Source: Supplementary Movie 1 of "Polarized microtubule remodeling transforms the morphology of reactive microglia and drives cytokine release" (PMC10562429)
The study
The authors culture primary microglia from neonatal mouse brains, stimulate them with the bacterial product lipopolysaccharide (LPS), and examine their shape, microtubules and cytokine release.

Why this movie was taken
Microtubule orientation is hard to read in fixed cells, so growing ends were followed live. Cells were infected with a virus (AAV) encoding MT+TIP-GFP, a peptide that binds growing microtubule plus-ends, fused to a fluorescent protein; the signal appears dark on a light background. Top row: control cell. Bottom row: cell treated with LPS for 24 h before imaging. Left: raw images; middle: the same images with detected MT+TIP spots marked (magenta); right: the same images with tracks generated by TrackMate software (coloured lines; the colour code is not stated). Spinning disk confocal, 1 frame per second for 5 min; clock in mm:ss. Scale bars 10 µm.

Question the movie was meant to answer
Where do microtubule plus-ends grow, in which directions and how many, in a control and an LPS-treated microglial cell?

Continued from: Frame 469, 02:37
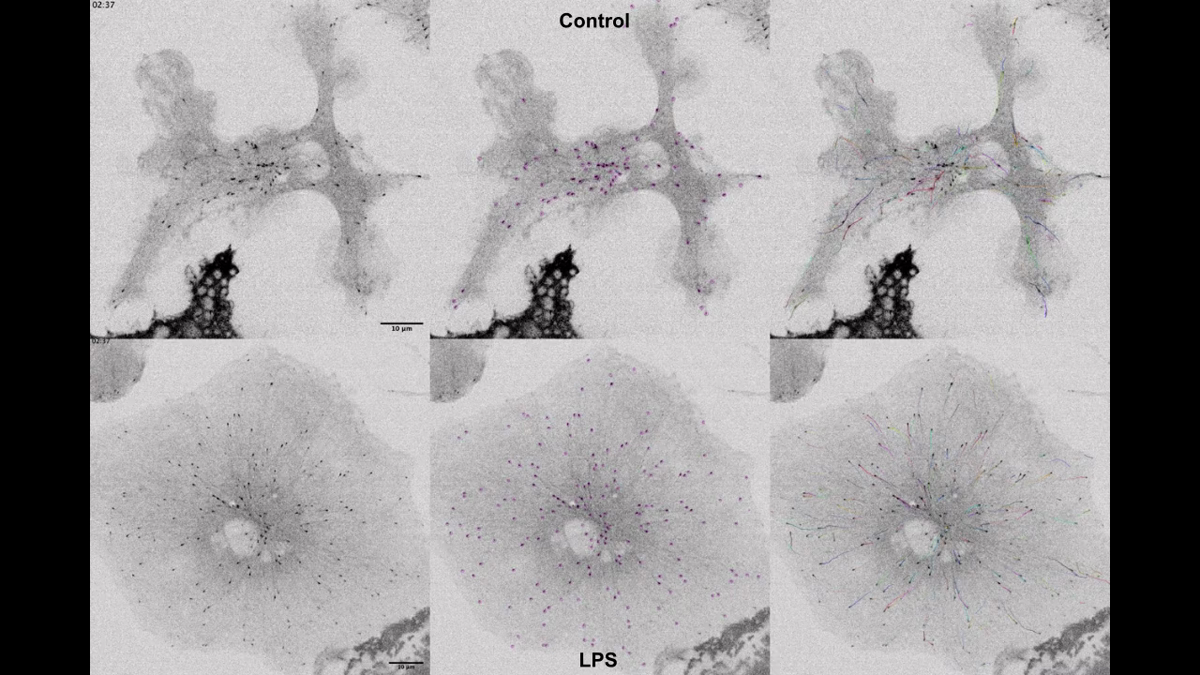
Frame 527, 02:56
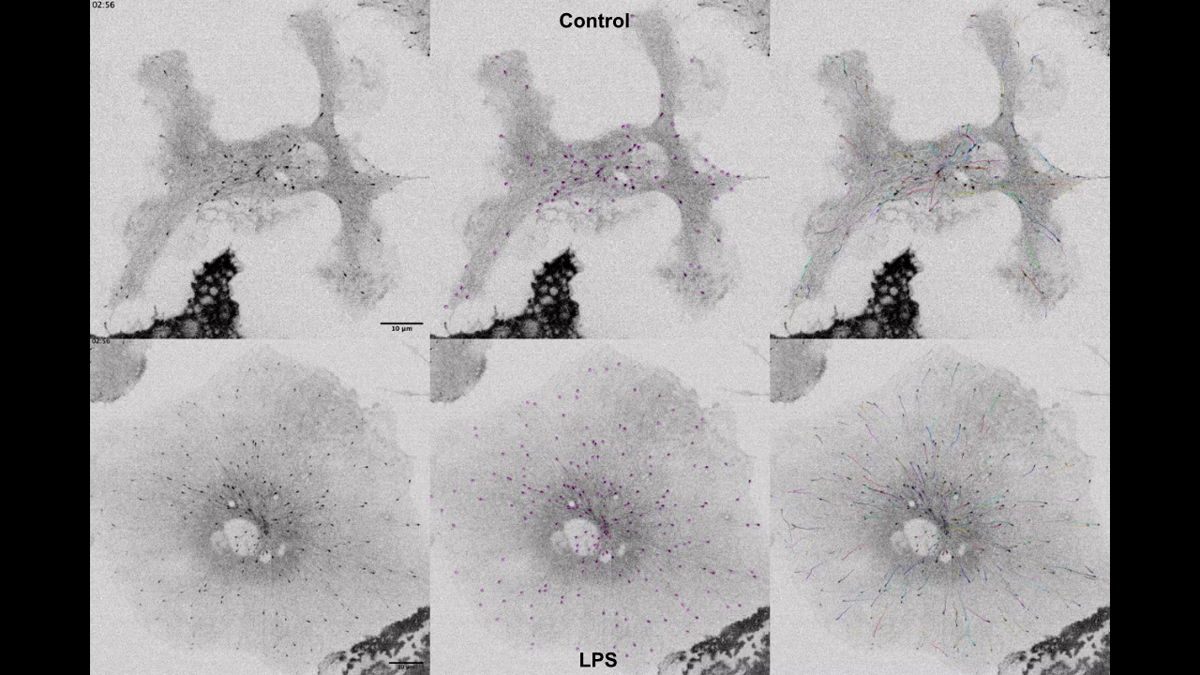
The LPS-treated cell keeps seeding or rescuing microtubules at its central focus. Comets now converge on a compact, probe-rich spot against the nucleus, and new tracks fan out from it on nearly all sides. This is the clearest sign so far of a centrosome-like organizer, though sharper focus may contribute. Several comets cross the nucleus midway through, so microtubules do pass over or under it. Ruffles spread along the upper outer margin and a wrinkled patch forms behind it, while from about 02:42 a thin, nearly comet-free sheet pushes out several micrometres beyond the old margin. Actin probably drives this spreading, and the aster persists behind it.

In the control cell, comets beside the oval now form a small star around 02:46, with short lines leaving it in several directions, before spreading into a broader band. Such divergence strengthens the case for a local growth origin beside the nucleus, probably a centrosome or Golgi-associated site, although neither is labelled. The bulbous process loses its rounded, folded end and becomes blunt as comets appear near its tip. The ragged fringe in the bay persists, and a faint lamella bulges from the oblique process; both are nearly comet-free, again suggesting actin.

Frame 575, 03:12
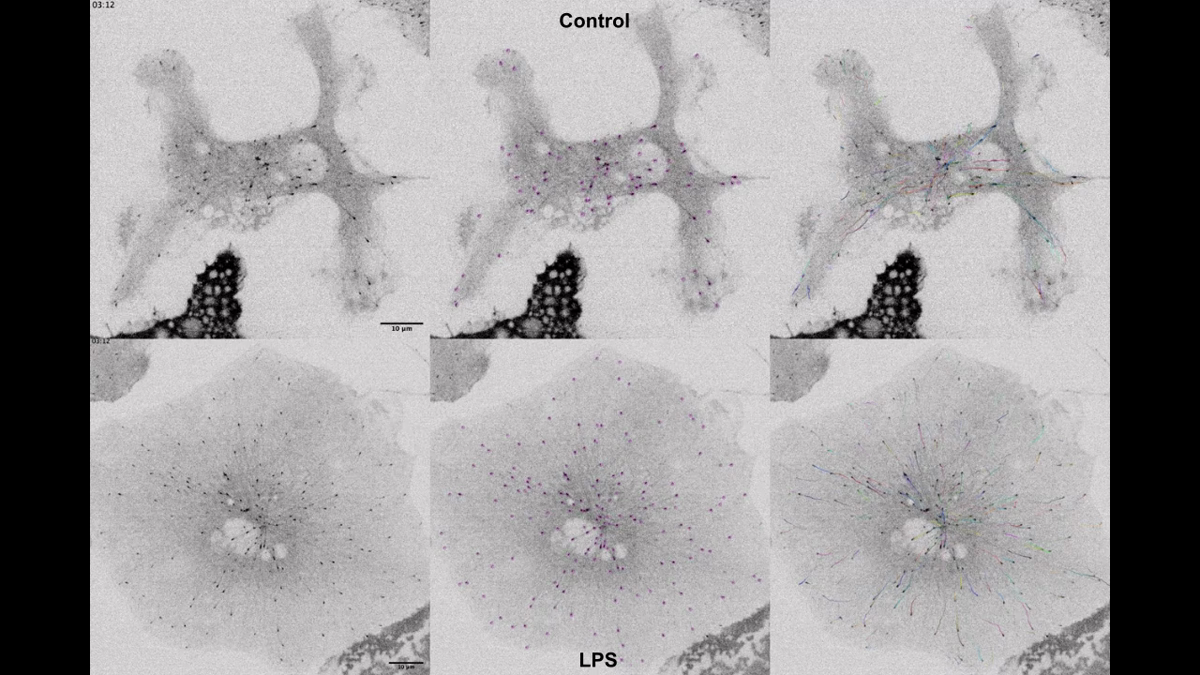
The LPS-treated cell calms the wrinkles behind its edge while its microtubules keep growing outward. The wrinkled patch smooths over about 15 s, but the thin sheet beyond the old margin stays out and carries a dense fold, so the cell is gaining area there rather than only ruffling. Lines of comets still fan from the compact central spot, several across the nucleus, although the spot looks less dense. A second tight cluster of comets gathers about 7 µm away along the nuclear edge, so growth may start from two neighbouring sites.

The control cell runs several nearly parallel tracks straight across the pale oval, showing that microtubules pass over or under it as well as around it. On the other side of the oval, comets form a compact star whose arms lead toward the upper process, the oblique process and the bay, the clearest sign yet of a perinuclear growth origin in this cell. The ragged fringe in the bay now contains rounded, pale compartments, perhaps macropinosomes formed as ruffles closed. Another shows at the base of the bulbous process, but the neighbour's vacuoles sharpen too, so focus may merely have revealed them.

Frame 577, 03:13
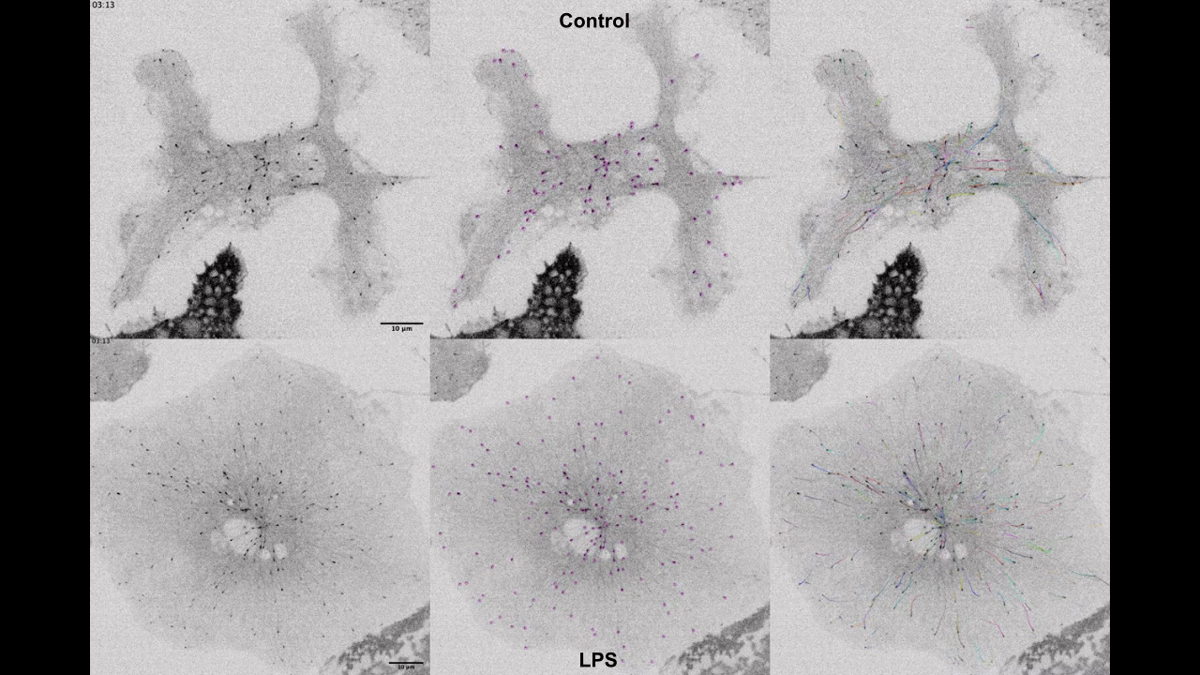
Both cells simply continue the growth already under way. Plus-ends that can be matched across this one second move less than about a micrometre, as expected from the earlier speed estimate, and the LPS-treated cell keeps its aster and central convergence zone unchanged.

In the control cell, the pale oval and the rounded compartments in the bay's fringe lose contrast abruptly, while extra comets appear along the body's upper edge, in the upper process and at the base of the lateral protrusion. The neighbour's vacuoles change at the same moment, so a focal shift is far more likely than a burst of nucleation or collapse of the compartments. Comets remain clear over the oval as its outline fades, which supports microtubules passing above or below it. The fringe compartments may still be macropinosomes, but their appearance in the last interval cannot be used to time their formation.

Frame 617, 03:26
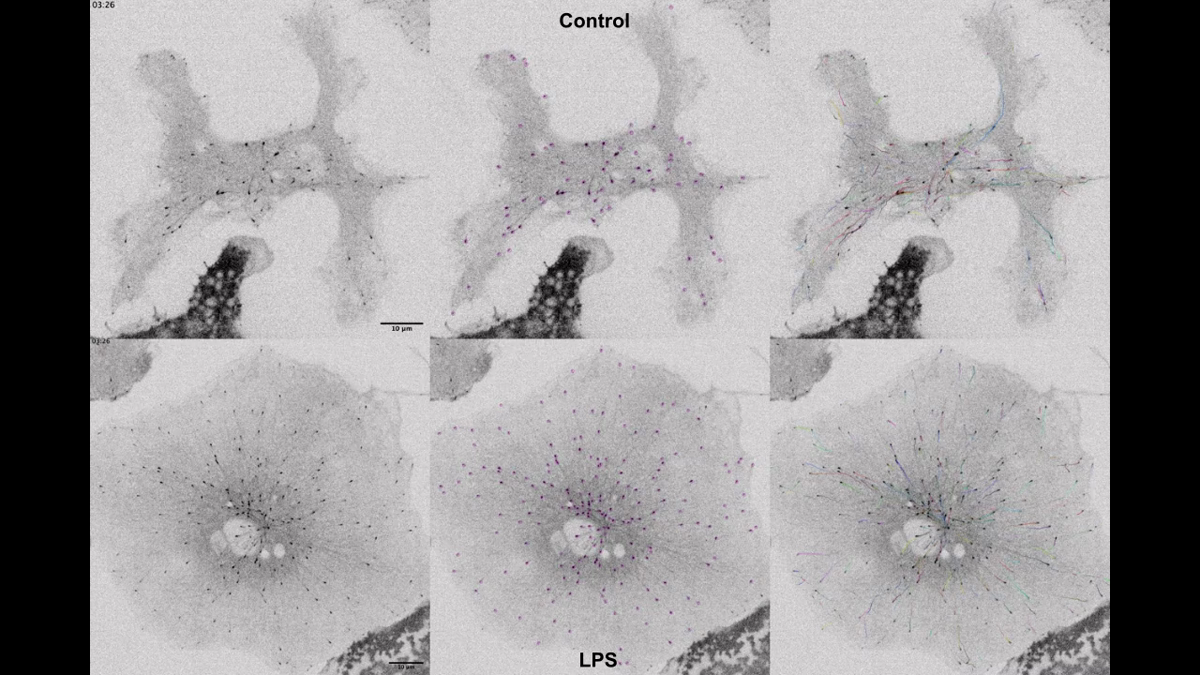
The control cell sends plus-ends out of its body in opposing directions from the zone beside the pale oval. A file of comets follows curved, nearly parallel tracks into the base of the oblique process, while a long track bends from beside the oval into the upper process and others cross the oval toward the lateral protrusion. The star of comets beside the oval loosens as these streams lengthen, as expected if microtubules started there and grew away.

The vacuole-filled neighbour again pushes out a smooth lobe, which widens steadily over about 10 s to several micrometres. It forms on the opposite side of the neighbour's tip from the earlier lobe, so protrusion recurs without being fixed to one site, and its gradual growth argues against a focal change. The lobe lacks vacuoles, so it may be an actin-driven lamella or a pressure-driven bleb.

The LPS-treated cell renews its outward tracks on nearly all sides. Comets look denser around the convergence zone, but the pale compartments sharpen too, so increased nucleation is not established. The thin sheet beyond its upper margin darkens and gains a folded rim, and a few comets now enter it.

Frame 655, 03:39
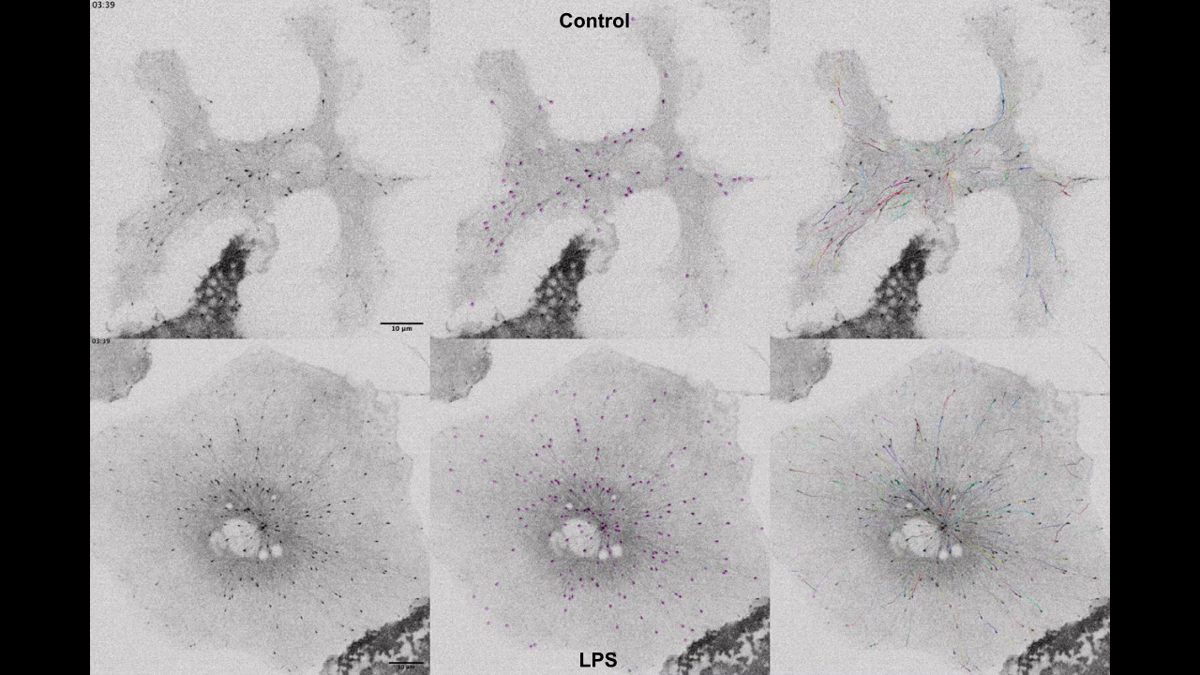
The control cell keeps its opposing streams of microtubule growth. Plus-ends continue from the body into the oblique process along curved tracks that spread across its broadened base, while a file of comets forms along the body's upper edge, leading toward the upper process. Several more gather in the lateral protrusion, whereas the broad process thins to about two near its end and the oblique process's tip is almost empty. The streams still lead away from the zone beside the oval, so bundles probably channel growth from a common source unevenly; blurring of the cell also hides some comets.

The neighbour's smooth lobe holds its shape for about 10 s, then narrows and turns ragged within a few seconds. This looks like a protrusion collapsing into ruffles, although a bleb wrinkling as actomyosin pulls it back would look similar.

In the LPS-treated cell, the upper outer margin folds again while microtubules still radiate from the perinuclear region, where two compact comet clusters about 7 µm apart now line the nuclear edge. Comets thin slightly near the periphery by the end but stay dense centrally. More plus-ends may be stopping before the edge, though focus could also hide them.

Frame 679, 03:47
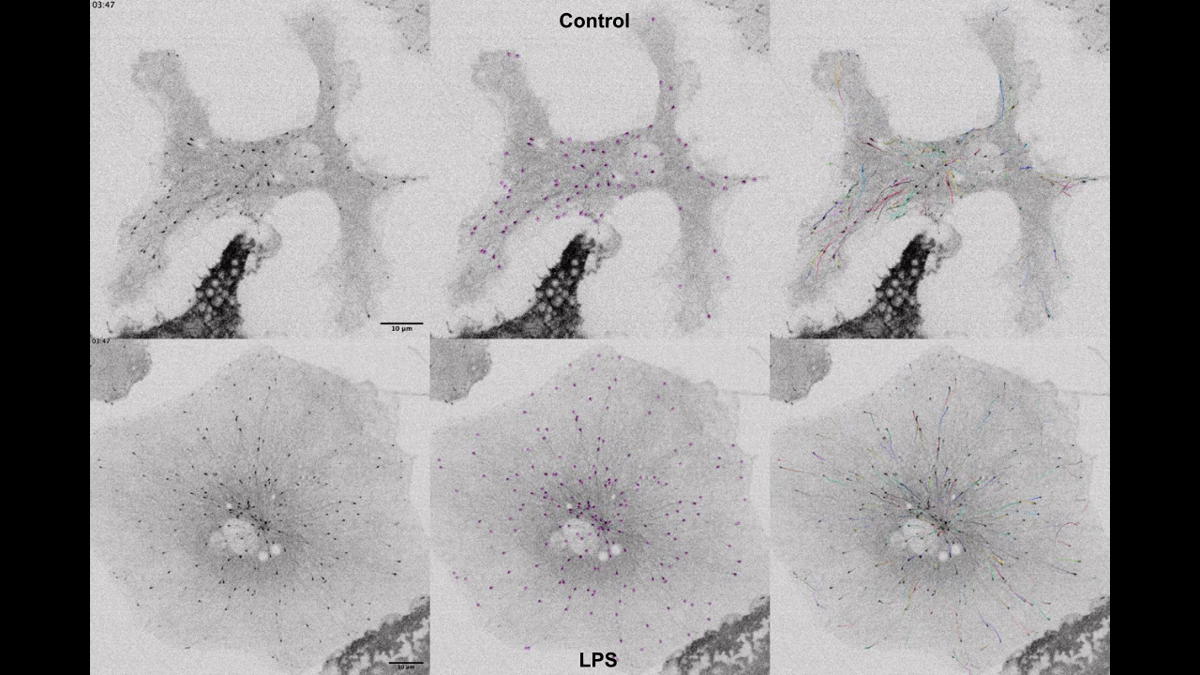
The LPS-treated cell delivers plus-ends farther toward its edge again. Over eight seconds its tracks lengthen outward from the same focus, and comets reappear across the outer zone, a few close to the upper margin. The peripheral thinning I noted last time was therefore brief and does not show that microtubules systematically stop short of the edge. The upper folds flatten as the array persists, another sign that ruffling proceeds without the aster rearranging.

The control cell keeps feeding its processes separately. Comets follow the curved files farther into the oblique process, although few lie near its tip, while others string out from the body's upper edge into the upper process, probably along a shared bundle. One plus-end in the broad process advances about a micrometre toward its end, and a pair appears at the bulbous tip. The body's comets look more numerous by the end, but spikes and smaller vacuoles emerge in the neighbour at the same time, suggesting a focus shift rather than more nucleation.

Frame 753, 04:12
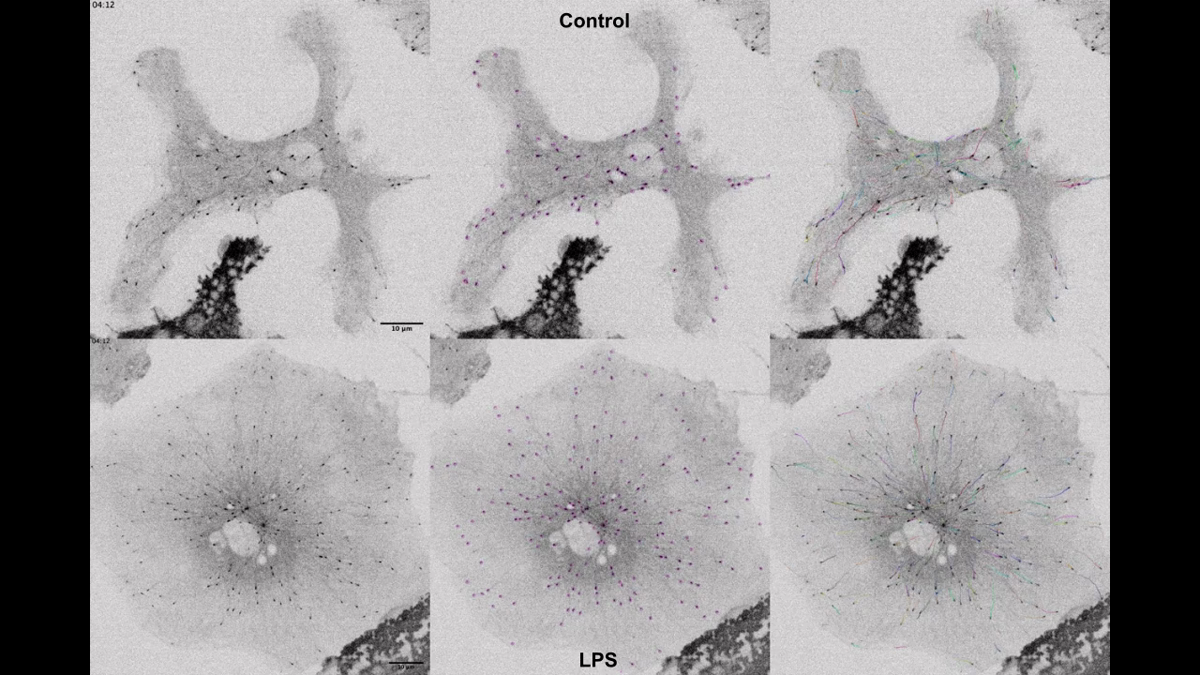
The control cell pulls back the ragged fringe in its bay, while microtubules grow along the exposed edge and into neighbouring processes. The fringe and its rounded compartments are lost over the interval, leaving thin strands probably attached to the substrate, which fits actin-driven retraction. Files of comets spread through the oblique process, now about 14 µm wide near its base, almost twice its width a minute and a half earlier. Polarity there is mixed: along the inner edge one plus-end grows from 03:52 roughly 10 µm back toward the body, against the main stream. Other plus-ends follow one another down one side of the broad process and fill the lateral protrusion, suggesting shared bundles. A small pale compartment beside the oval is clear again, bordered by strong comets; the growth zone lies next to it, so it is probably a vacuole near the origin rather than the origin itself.

The neighbour's lobe shrinks back in stages, completing its retraction.

The LPS-treated cell's upper margin becomes scalloped and wrinkled again, while comets keep fanning from two dense spots about 7 µm apart against the nuclear edge. Few comets lie over the nucleus now. Microtubules also reach into the sheet added earlier, so the array extends with the spreading edge.

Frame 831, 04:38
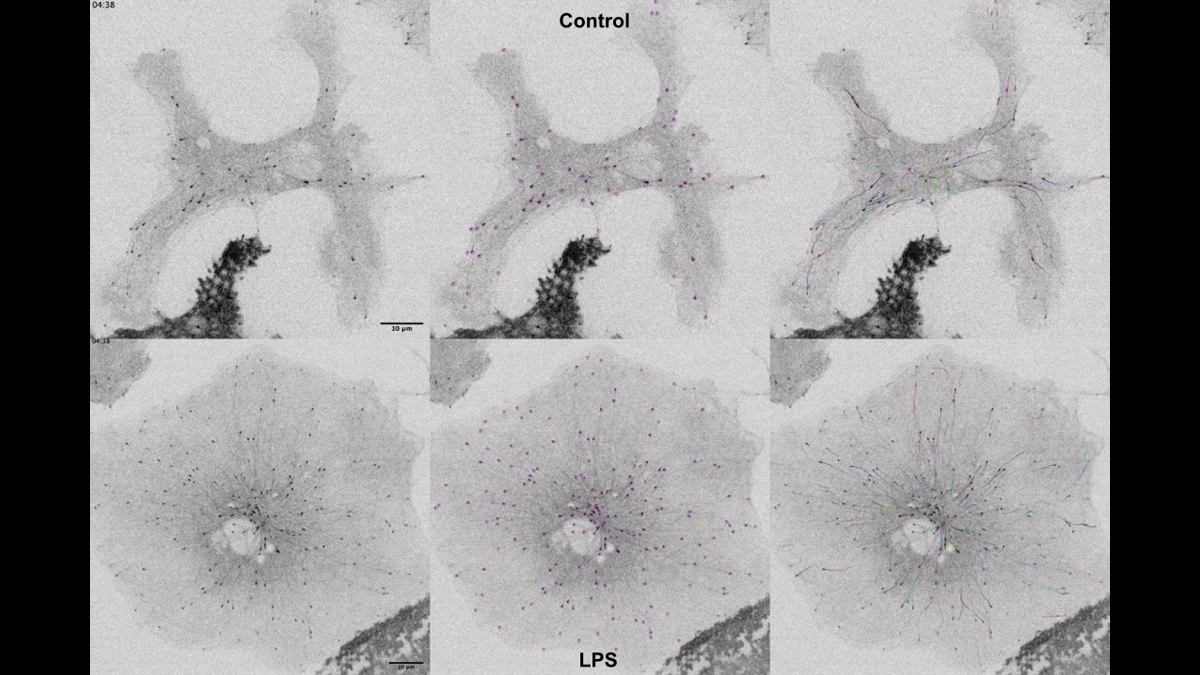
The control cell links its body to three processes through streams of growing microtubules. Plus-ends run from beneath the pale oval across the junction, some continuing into the lateral protrusion while others curve into the broad process. Another track extends from the body into the bulbous process, so growth there is probably fed from the body. Traced back, these streams still meet beside the oval. A faint lamella spreads along the broad process's middle over the last 10–15 s, widening it as the file of comets along one side is lost. The sheet holds very few comets, so actin probably drives it. The small compartment beside the oval fades as the cell blurs, while the streams continue. A thin strand still stretches from the body's lower edge toward the neighbour, probably a retraction fibre.

The LPS-treated cell keeps its outward aster while its scalloped upper margin leaves a wrinkled patch behind it, then mostly smooths. A track near the top bends sideways close to the edge, suggesting that the edge can deflect an arriving plus-end. Comets again cross the nucleus.

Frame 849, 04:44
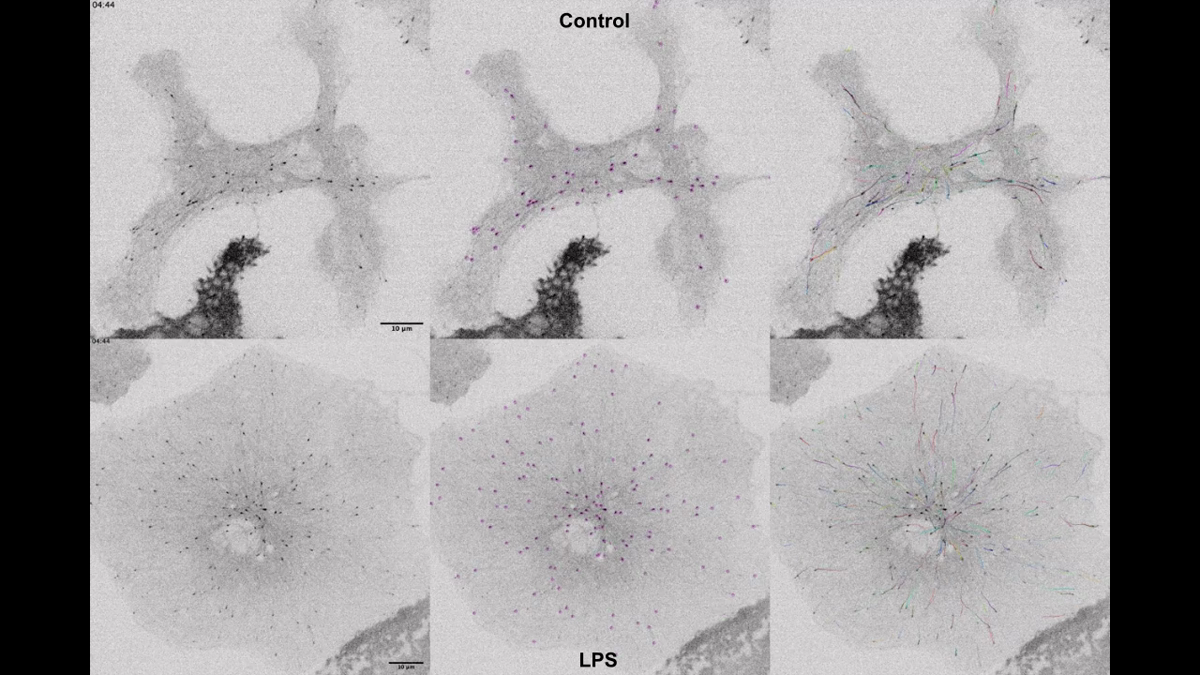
Both cells continue growing microtubules along their established layouts. In the LPS-treated cell, several plus-ends advance toward the upper margin, lengthening near-parallel tracks by a few micrometres and extending the outward-directed aster. Comets become fainter near the centre and over the largest compartment, mainly in the last two seconds. The surrounding haze and compartment outlines fade with them, so a focus or signal change is more likely than a sudden halt in nucleation or growth.

The control cell gathers comets along its lower edge at the mouth of the oblique process, where overlapping curved tracks again suggest bundled guidance, while others head from the body toward the oval. A plus-end in the lateral protrusion runs outward until it reaches the edge of the recorded field, so its disappearance there cannot be read as catastrophe. The broad process keeps its rounded lamella with only a few comets in or beside it, still consistent with actin-driven spreading.

